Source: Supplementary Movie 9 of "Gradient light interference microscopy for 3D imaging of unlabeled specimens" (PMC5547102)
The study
The authors build gradient light interference microscopy (GLIM), an add-on to a DIC microscope. Two copies of the image, shifted sideways by less than the diffraction spot, interfere; four frames with different phase shifts are combined to measure the phase gradient across the sample. They test it on beads, cultured HeLa cells and bovine embryos.

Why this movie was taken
It sets GLIM beside an earlier quantitative phase method, spatial light interference microscopy (SLIM), on thick, light-scattering samples. It is a time-lapse of embryos (the paper's embryos are bovine), with no dye or fluorescent label; grey levels are optical contrast, not a marker. Left: SLIM. Right: GLIM, with black around the embryo. The two panels show different fields; the right panel is blank in the first frame. The last frame is stamped 600 min, in the right panel; the frame interval and the objective are not stated for this movie. Scale bar 30 µm, drawn in the right panel; whether it and the clock also apply to the left is not stated. The paper says bovine embryos have prominent lipid droplets.

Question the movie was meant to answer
How do embryos appear over time with SLIM and with GLIM, and how do the two methods compare on such thick samples?

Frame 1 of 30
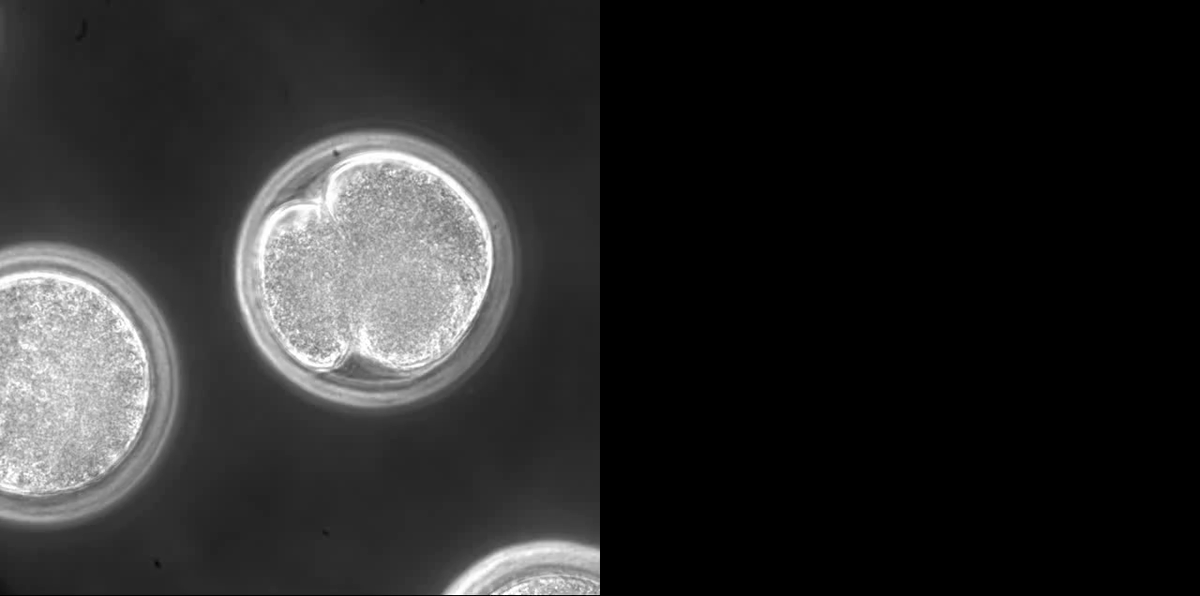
These are early embryos, bovine in the paper, each a large cell or a few cells enclosed in a zona pellucida, the glycoprotein shell that holds the blastomeres together. In early cleavage, blastomeres divide with almost no growth, so the same cytoplasm is split into smaller cells. Bovine embryos run at first largely on maternal RNA and protein, and major genome activation comes around the 8- to 16-cell stage in other work. Their many lipid droplets, an energy store, scatter light strongly, so the movie tests how much of such a thick cell SLIM and GLIM can each reveal over hours.

The central SLIM embryo has already cleaved: a furrow indents it from opposite sides, separating two visible blastomeres and opening pockets of perivitelline space under the zona. One blastomere looks larger, which could mean unequal cleavage, or only a tilted view with cells overlapping; further cells could be hidden beneath. Its neighbour shows a single rounded outline with no furrow, so it is probably an uncleaved egg or zygote, though a cleavage plane lying in the image plane would look similar. The cytoplasm is densely granular, consistent with abundant lipid droplets, and no nucleus can be made out. The GLIM panel is still blank, so it says nothing yet about its embryo.

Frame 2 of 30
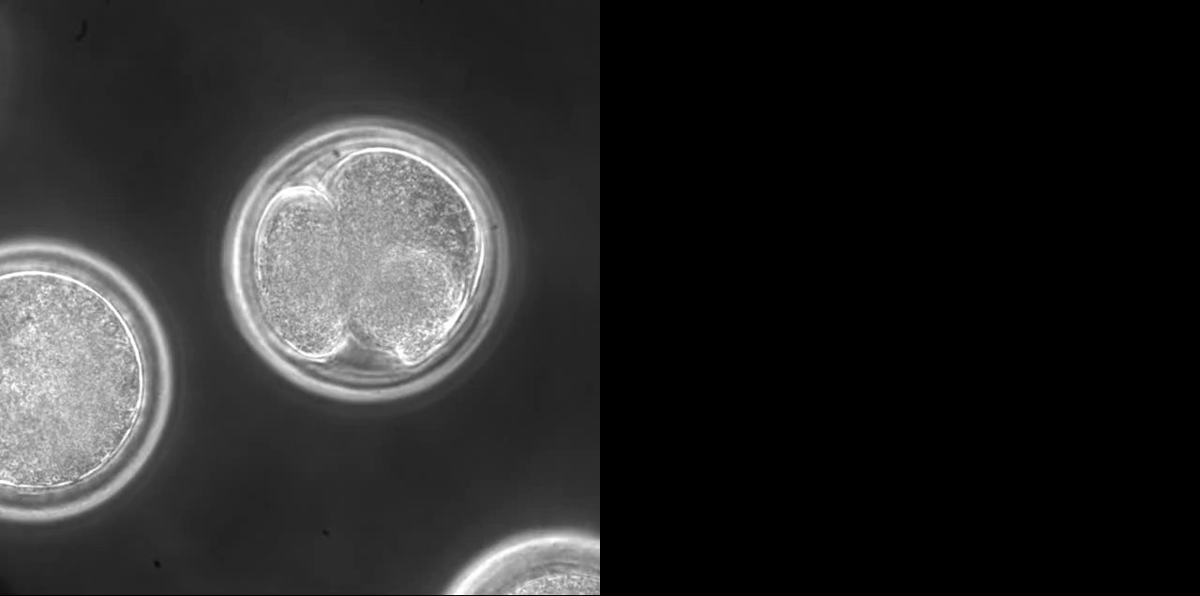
The larger part of the central embryo now looks like at least two overlapping blastomeres. A rounded cell margin has come into view inside it, beside the lower furrow, and a small cap of granular cytoplasm stands apart at the nearby edge. That makes the earlier reading of one oversized blastomere less likely, so cleavage need not have been very unequal.

The larger cell could have divided between these frames, but the zona outlines of all three embryos changed together, so a shift in focus may simply have exposed a cell already lying above or below. The original furrow stays in place and no constriction is seen in progress, so I favour a hidden cell, without excluding a new division. The small cap could be part of a deeper blastomere or a cytoplasmic fragment.

The neighbouring cell still shows no furrow despite the changed focus, which modestly supports its being uncleaved. The GLIM panel remains blank.

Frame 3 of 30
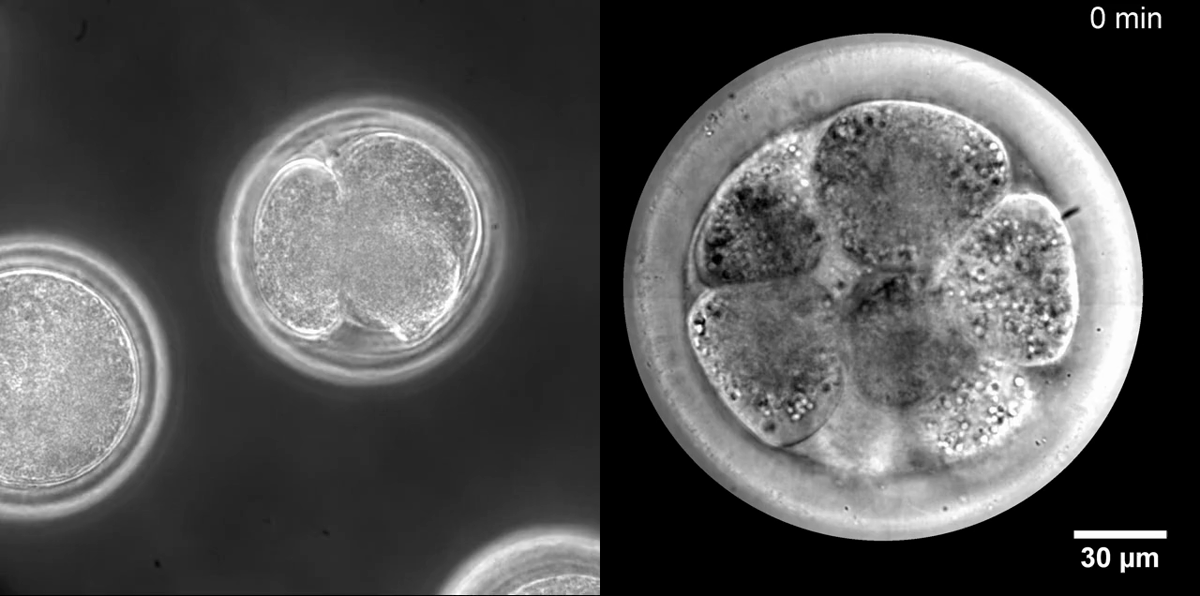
The GLIM embryo, now visible at its 0 min, is well into cleavage: about eight cell profiles can be made out, some only as pale, out-of-focus or overlapped bodies, so more may lie deeper. The best outlined blastomeres are unequal, the largest about 60 µm across and the others roughly 40-50 µm, inside a space about 125 µm wide. Three equal halvings without growth would give cells half the egg's diameter, near 60 µm, and a fourth about 48 µm. A profile cut off-centre looks too small, so I guess the 8-cell stage or partway to 16, near major genome activation in other work (PMC5840315). The cells keep rounded outlines with clefts between them, so they have not compacted into a smooth mass.

Individual droplets, presumably lipid, stand out in several blastomeres, often crowded toward the outer cortex with finer-grained cytoplasm inward. Each daughter has apparently inherited a share of the maternal store. No nucleus is certain.

In the central SLIM embryo, the inner margin has faded while the furrow and small edge cap remain. That weakens the case for a new division and favours a change in focus or a slight roll. Its neighbour remains unfurrowed.

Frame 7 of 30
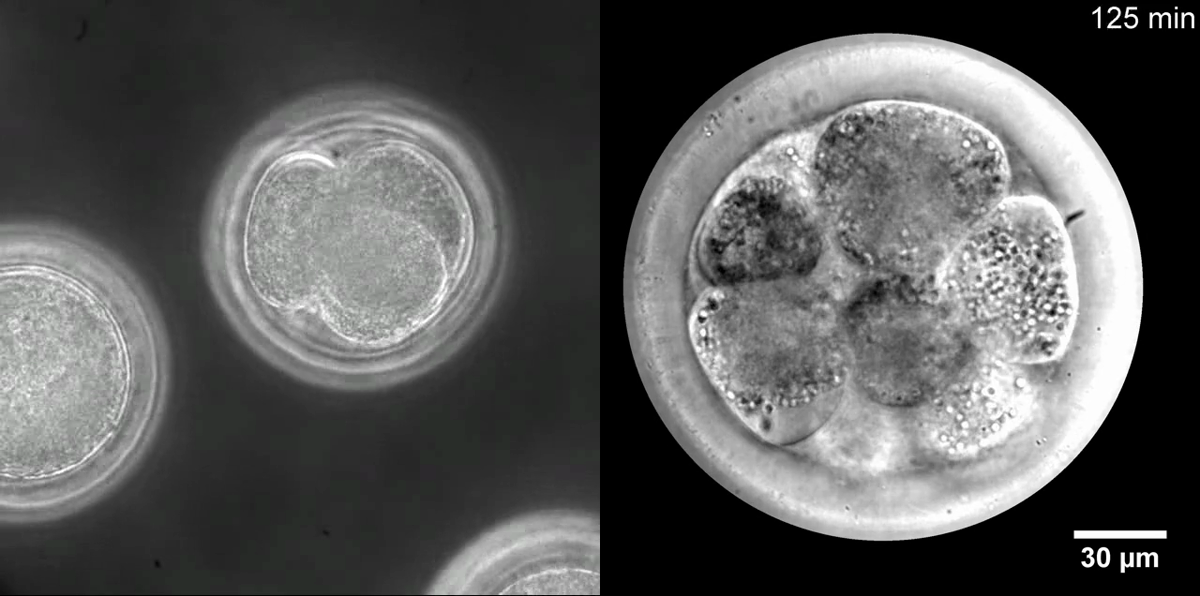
The GLIM embryo is between divisions over these 125 min: its visible blastomeres keep their outlines and contacts, with no furrow and no compaction, while they rearrange their contents. In one peripheral blastomere, the droplets progressively draw back from the outer cortex into a band with a sharp edge, leaving a clear crescent that deepens to about 10 µm and keeps only a few inclusions. The sharp outline around it argues against focus drift alone. The most droplet-rich cell, on the opposite side of the embryo, also shuffles its droplets and keeps a clear cap under its membrane at the end beside the largest blastomere. Probably the cytoskeleton, microtubule motors or cortical actin, is sorting organelles away from part of the cortex; buoyant drift of lipid is another possibility. Whether this precedes division cannot be told yet.

In the central SLIM embryo, the inner margin returns while the zona blurs, so focus is again involved. It now outlines a third, overlapping blastomere, and the edge cap has merged into its contour. The cap was therefore probably part of that cell, not a fragment. The neighbour remains unfurrowed.

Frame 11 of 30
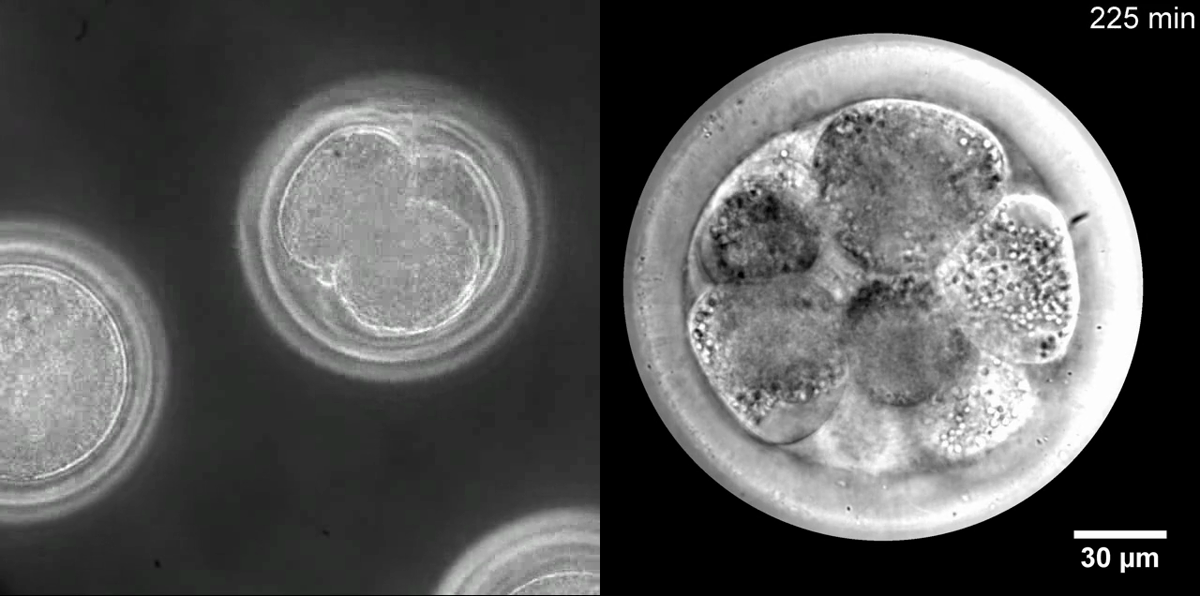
The GLIM embryo remains between divisions through 225 min. Its visible blastomeres show no new furrow and have not compacted, and the cleft where several of them meet is plainer, so they still adhere only partly. The peripheral blastomere holds its clear crescent at about the same depth, near 10 µm, but reshapes its edge: the last stray inclusions join the droplet band at the zona side while the band retreats a little at the inner side. In the most droplet-rich cell, droplets press into part of the clear cap beside the largest blastomere and thin out at the opposite end. A stable crescent in one cell and a shifting droplet mass in another suit local cytoskeletal transport or stirring better than a common buoyant drift, and give no sign of imminent division, although small focus changes could contribute.

The central SLIM embryo shifts as a whole and turns by about 20° while its neighbours barely move, so passive turning in the medium is more likely than active movement. The turn separates three lobes more clearly, supporting at least three overlapping blastomeres, with a fourth possibly hidden. Their furrows and inner margin were already present, so this is a new view of existing cells. The neighbour remains unfurrowed.

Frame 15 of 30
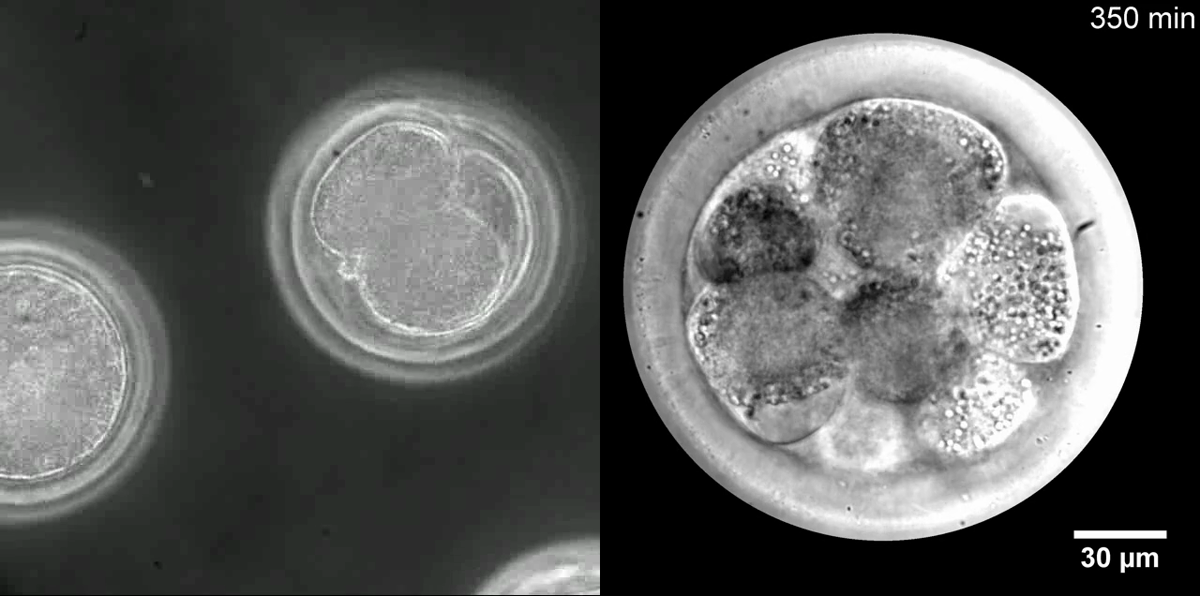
The GLIM embryo is still between divisions at 350 min: its blastomeres keep their number, rounded outlines and partial contacts, while their interiors keep stirring. In the most droplet-rich cell, the droplet mass shifts from one end to the other: the cap beside the largest blastomere clears and grows, while droplets fill the previously sparse opposite end, mostly between 300 and 325 min. The peripheral blastomere still holds its clear crescent, which has grown slightly, and the darkest cell now also has a smooth, droplet-free corner against the zona. Clear zones that face different ways suit local cytoskeletal transport better than lipid floating upward. Nearly six hours without a furrow fit the lag phase reported in other work, a fourth cycle of about 41 h or a fifth of about 33 h (PMC3348877), but do not prove it.

In the SLIM embryo, a small rounded body in the lower furrow becomes plainer, then blurs again. It was already partly visible, so it is probably a polar body or a cytoplasmic fragment lodged between blastomeres, not a new cell. The lobes drift together with their zona, and the embryo at the edge of the field shifts too, which supports passive movement. The left neighbour remains unfurrowed.

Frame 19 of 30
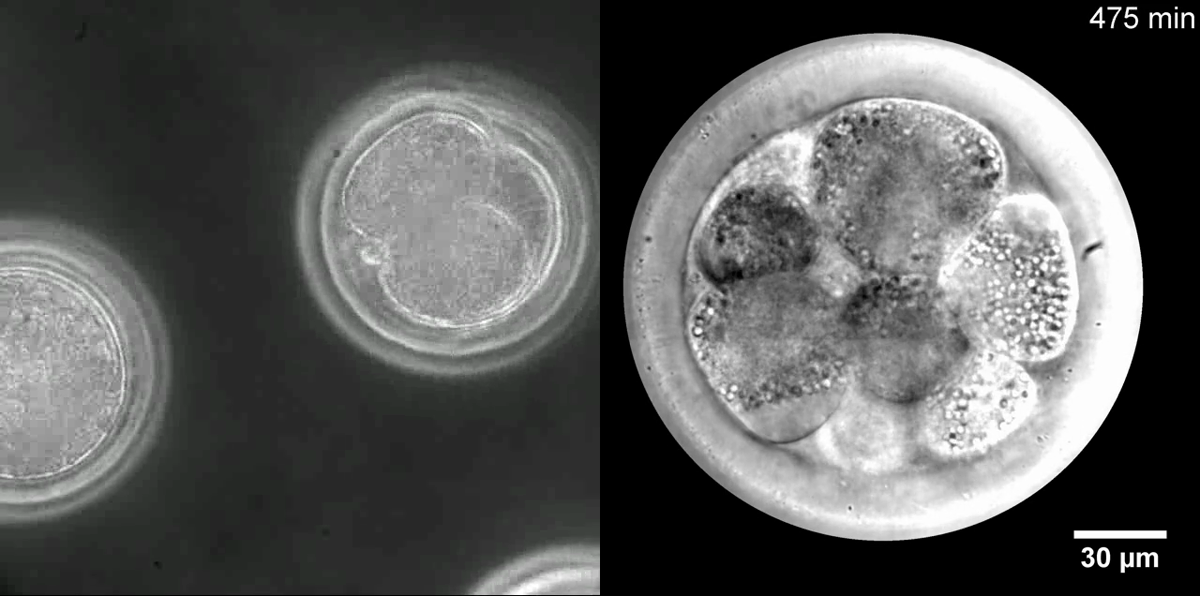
The GLIM embryo stays between divisions to 475 min, but its cells keep redistributing droplets, so the cytoplasm is still mobile. In the most droplet-rich blastomere, the cleared cap widens and the side facing the embryo's centre also clears as droplets gather toward the zona. The small cell beside the darkest blastomere loses most of its distinct droplets around 400 min; they blur before they vanish, so they probably moved out of the focal plane. Since cell outlines and contacts barely change, local transport, including movement in depth, is likelier than a large focus shift. The peripheral blastomere's clear crescent enlarges further behind a straighter droplet band, as if organelles are held off that cortex.

At 425 min a membrane-bounded body about 4 µm wide appears in the perivitelline pocket between the darkest and the peripheral blastomeres. It is probably a small cytoplasmic fragment shed there or drifted in from another depth; its release is not seen. About eight hours without a furrow fits a long cycle, but developmental arrest is also possible.

In the drifting SLIM embryo, the small body now appears as a rounded profile at the furrow's mouth, strengthening the polar body or fragment reading. The inner margin shows as a longer arc without any new constriction, so a slight roll is more likely than division. The neighbour remains unfurrowed.

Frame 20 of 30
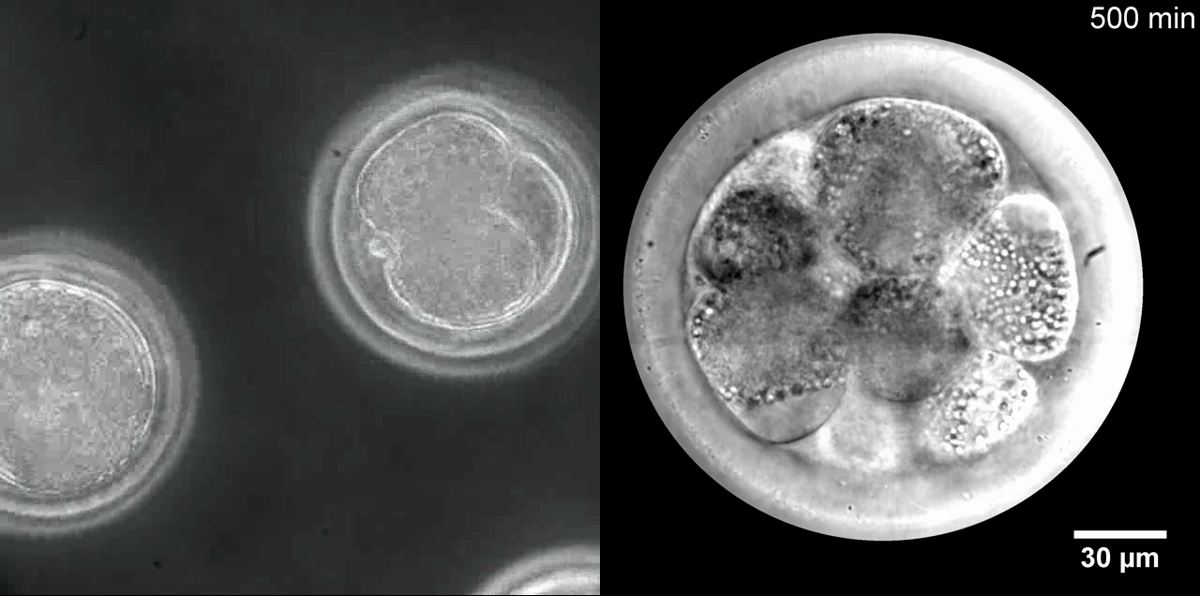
The GLIM embryo spends these 25 minutes still between divisions, with its droplets held away from parts of the cortex. In the most droplet-rich blastomere, the cleared cap keeps its size and its gradual edge against the packed droplets. In the peripheral blastomere, the droplets near the clear crescent tighten from a band about 6 µm thick into a row about 4 µm thick along its edge. Persistent boundaries in two cells whose outlines hold steady suggest that a cortical zone, probably rich in actin, excludes large organelles, though slight focus change could sharpen the row too. The small body in the perivitelline pocket stays there, between the same two cells. No furrow or compaction appears by 500 min, so slow cycling and arrest remain unresolved.

In SLIM, the uncleaved-looking neighbour slides inward with its zona by about a tenth of its diameter, exposing more of its rounded outline and still no furrow, though short second arcs just inside its rim hint at an overlapping cell. The central embryo drifts the same way and turns by about 6°, carrying its upper furrow and furrow body around with it. The existing lobes therefore probably rotated passively, perhaps pushed by medium flow, rather than dividing.

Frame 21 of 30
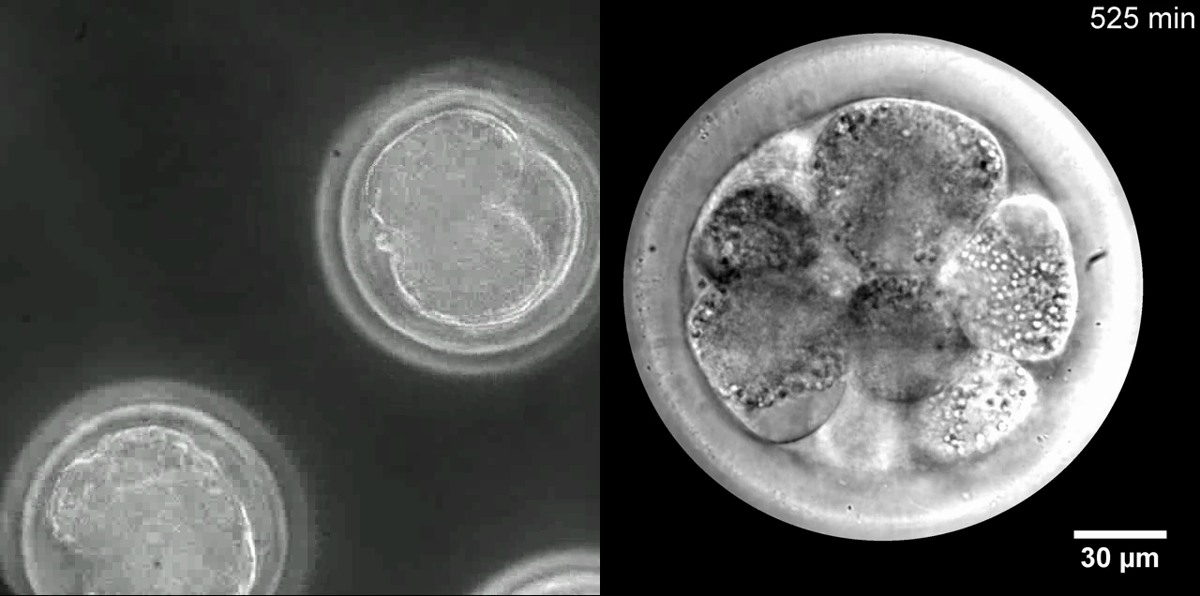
The SLIM embryo I had called uncleaved no longer has a smooth outline: its surface shows several shallow bulges and a deep notch at one side, with a wider perivitelline space under the zona. It may have begun cleaving, with its cortex contracting and ruffling, but zona and embryo together have also jumped about 0.6 of a diameter since the last frame, after moving only about a tenth of that in the one before, while the central embryo moved only slightly. Rolling could therefore have exposed blastomeres that were already there, and a different embryo drifting in cannot be excluded. Either way, my uncleaved reading no longer holds securely. Fragmentation or blebbing would also give an uneven edge. The central embryo keeps its lobes and furrow body.

The GLIM embryo remains between divisions at 525 min. Its peripheral blastomere keeps a narrow droplet row beside a clear crescent, with more droplets crowding behind one end of it, and the droplet-rich cell keeps its cap, now slightly larger, with a diffuse edge. Both clear zones thus outlast the shuffling of individual droplets, which suits continued stirring beside a cortex that still excludes them.

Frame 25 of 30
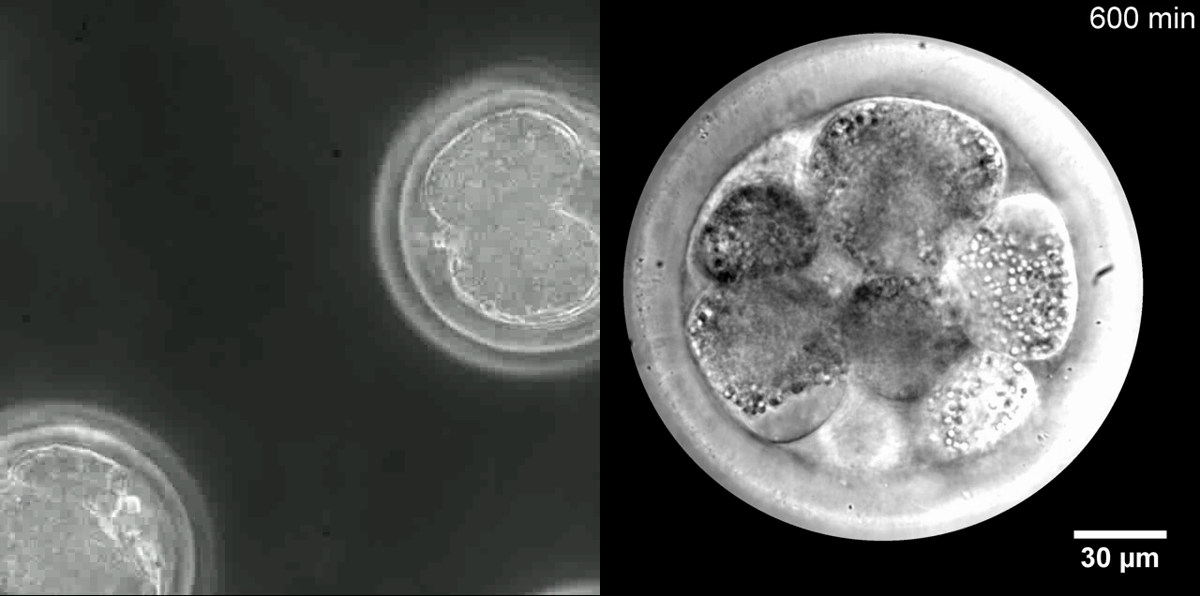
The SLIM embryo I first called uncleaved now looks multicellular or fragmented. An inner rounded margin first overlaps its smoother outer edge, then a cleft separates lobes, with small bright bodies lodged in it, probably polar bodies or cytoplasmic fragments. The view changes from frame to frame while the whole embryo drifts away from the central one. Rolling that exposes existing cells is therefore likelier than a single cleavage, though division or blebbing during the roll remains possible. The central embryo keeps its lobes and furrow body as it leaves the field.

The GLIM embryo reaches 600 min with no furrow or compaction. Its clock and image then hold, so its record ends at ten hours, leaving slow cycling or arrest unresolved. Droplets still shift: the cap of the droplet-rich cell enlarges and its edge sharpens, while the peripheral blastomere's crescent gives back a little ground as droplets settle along it toward the zona, so the cytoplasm has not frozen. The small body in the perivitelline pocket is gone from view by 600 min, probably having moved out of focus. The pale body between the peripheral and lower droplet-laden cells keeps the rounded rim it has shown for hours, so it is probably a deeper, out-of-focus cell or fragment.

